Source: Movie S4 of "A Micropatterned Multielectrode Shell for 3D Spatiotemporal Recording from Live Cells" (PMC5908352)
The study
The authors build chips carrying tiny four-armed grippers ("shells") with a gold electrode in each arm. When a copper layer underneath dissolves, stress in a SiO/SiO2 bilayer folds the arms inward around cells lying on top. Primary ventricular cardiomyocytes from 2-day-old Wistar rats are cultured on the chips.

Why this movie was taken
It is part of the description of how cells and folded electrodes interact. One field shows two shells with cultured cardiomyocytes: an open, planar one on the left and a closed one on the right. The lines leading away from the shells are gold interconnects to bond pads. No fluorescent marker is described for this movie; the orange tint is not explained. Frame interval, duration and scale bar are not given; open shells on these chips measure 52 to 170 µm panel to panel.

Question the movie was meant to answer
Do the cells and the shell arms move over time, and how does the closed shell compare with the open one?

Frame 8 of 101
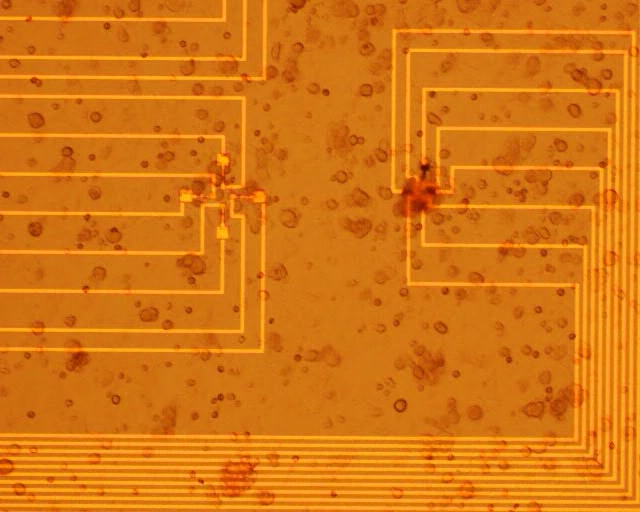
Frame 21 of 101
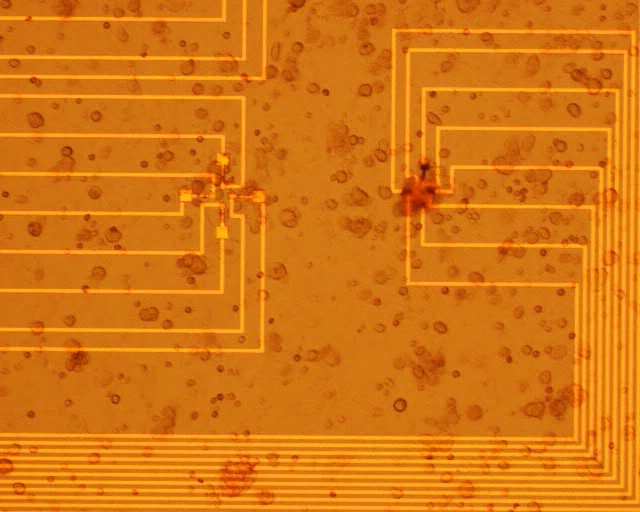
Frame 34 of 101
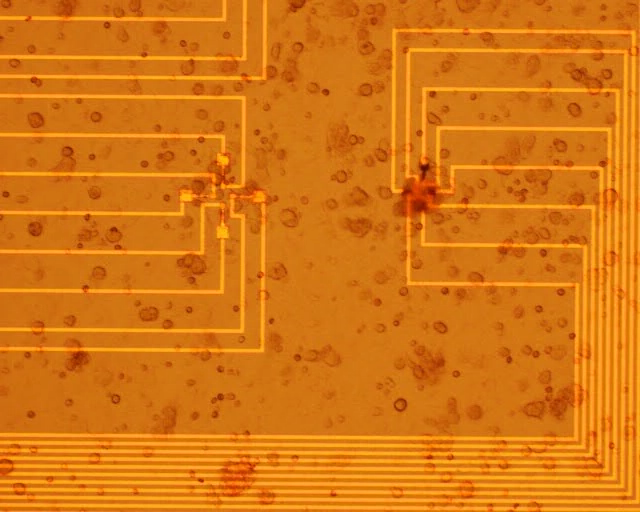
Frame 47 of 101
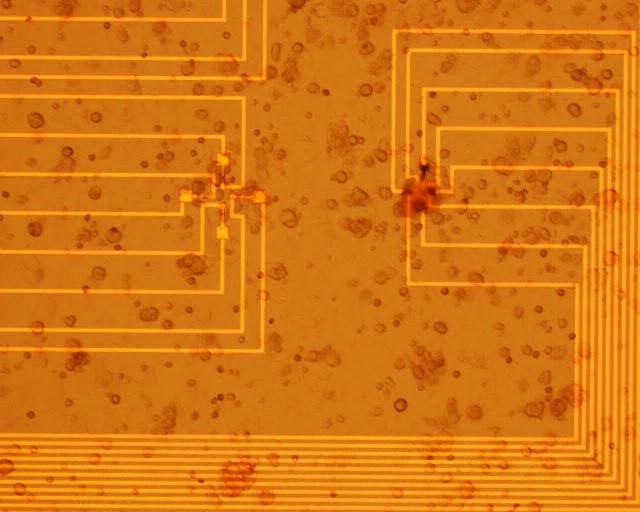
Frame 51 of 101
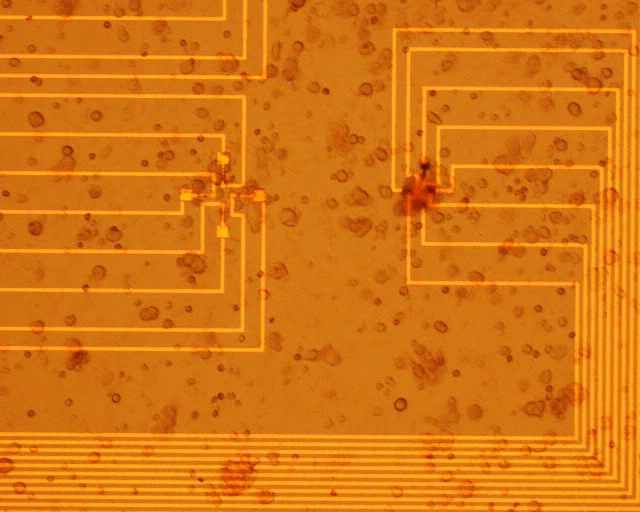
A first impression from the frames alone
Folding may trade closer contact for a beat-locked motion artefact. Seen: only the closed shell's electrodes move locally, on every beat, with a one- to two-frame rise and a return of about three frames. Known: changing the gap between an electrode and a membrane can change seal resistance and therefore recorded amplitude. Inference: recordings from closed shells could carry a slower mechanical component locked to each beat that planar shells lack, and it could be mistaken for part of the field potential. The movie has no electrical trace, so this is a prediction.

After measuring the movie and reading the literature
Closed electrode arms twitch with each beat
In one movie, a folded electrode shell twitches by about half a pixel on 14 of 14 heart-cell beats while a flat one stays still, as its authors already state; but objects on the flat shell mostly do not move either, and whether the twitch disturbs the recorded voltage is untested.

The tests that would decide this claim cannot be run here: there is no voltage recorded with the movie, no contraction block, no impedance and no open shell shown to carry beating cells. What follows separates what is seen from what is predicted.

Seen: heart cells held by one folded shell move its arms. With vibration removed and beats timed from a distant cell, the lower arms and body deflected on 14 of 14 beats and the north arm on 11 of 14. Mean excursion was 0.4-0.6 pixel, with a stroke of one or two frames and a return of usually two. The arms do not slide rigidly: a simple shift explains only 14-25% of the beat-related image change, though focus and brightness explain less (0-7%). The north arm follows the lower arm by about one frame on 13 of 13 beats.

The one open shell is still: 0 of 4 pads moved more than 0.3 pixel on any beat, and artificial motion of 0.05 pixel was detected on 4 of 4. Two of ten larger-window tests gave weak signals of 0.04-0.05 pixel, so motion that small is not excluded.

The comparison is not matched. Only 3 of 35 objects on the open shell move with the beat, against 45 of 86 in the ring around it and 340 of 656 elsewhere. Either nothing there was pulling or a still-attached shell held it fixed; one shell of each kind cannot say.

Untested: that arm motion adds a slow component to the voltage. The published recordings lean against a large one. The amplifier passed 1 Hz to 3 kHz, yet the one closed example trace, eight spikes in Figure 4, shows no bump after each spike; by eye any shift is under about 10 µV beside spikes near 250 µV. The compared amplitude is a spike of a millisecond or two, before shortening begins (established knowledge). But that trace is not known to come from this shell, was read from a small image, and the paper's own model makes amplitude sensitive to gap. A small effect remains possible.

The authors report the movement in the text and with the Movie S4 snapshot and interpret it as tight contact; they do not discuss a motion artefact in what I read. The nearest other work opened uses blebbistatin on stretchable cardiac arrays for a different question. The observation is therefore already in the source; the prediction is reasonable, untested and of modest interest.

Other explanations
1. Whole-field vibration: rejected (global motion r=0.02 with the beat, removed). About 1%.
2. Focus or brightness change read as motion: focus plus gain explains 0-7% of the beat difference versus 14-25% for shift; tilt out of plane not excluded. About 8% as main cause.
3. Open shell is still because the material on it does not contract, not because it is flat: 3 of 35 objects beat-locked there versus about half around it. About 50% as a substantial contributor. Equally possible: a still-attached flat shell holds its cells fixed. One shell of each kind cannot separate these.
4. A small electrical motion component below plotted noise: not excluded, about 20% (about 10% at a misleading size).
5. Cell and arm move together so the gap hardly changes (authors' reading, tight contact): about 55%; video cannot resolve a gap of tens of nm.

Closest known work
Nearest: PMC5908352, the source (opened in full): same arm movement, read as tight contact. Left as new: measured size, the unmatched open control, and the 13 of 13-beat lag between arms, all from one shell.
PMC9541716 (opened, passages): murine cardiomyocytes on stretchable arrays with blebbistatin, the control proposed here; used for beat variability. It states that blebbistatin is widely used to suppress motion artefacts in optical mapping.
PMC11838751 (opened, passages): shell arrays on beating cardiac organoids; no contraction artefact in the passages found.
PMC13588049 (opened, passages): deformable array, field potential with video motion; says confinement minimises artefacts.
PMC3426852, PMC6695445 (opened, passages): tighter coupling raises signal; electrodes fixed.
PMC7511828, PMC5968354 (opened, passages): video with field potential; no moving-arm artefact.
PMC6215211, PMC7923073 (not opened, abstract openings only): motion artefact of flexible neural electrodes; impedance following contraction.

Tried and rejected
A check failed on a software argument and was replaced by sub-pixel tracking. My earlier 14 of 14 count took its beats from the arm trace itself (circular); it was redone with an independent cell as clock, and the north arm fell to 11 of 14. Hand-picked cells were replaced by an automatic census; its blobs are round objects, not verified cardiomyocytes. I first rated the artefact idea 'not supported'; with no voltage for this movie, 'cannot tell' is the honest rating. Frame-to-seconds conversion and a micron scale were not adopted: neither is given. S3 was rejected as a replicate. Searches cover titles and abstracts of openly licensed papers only; finding no artefact test is weak evidence that none exists.

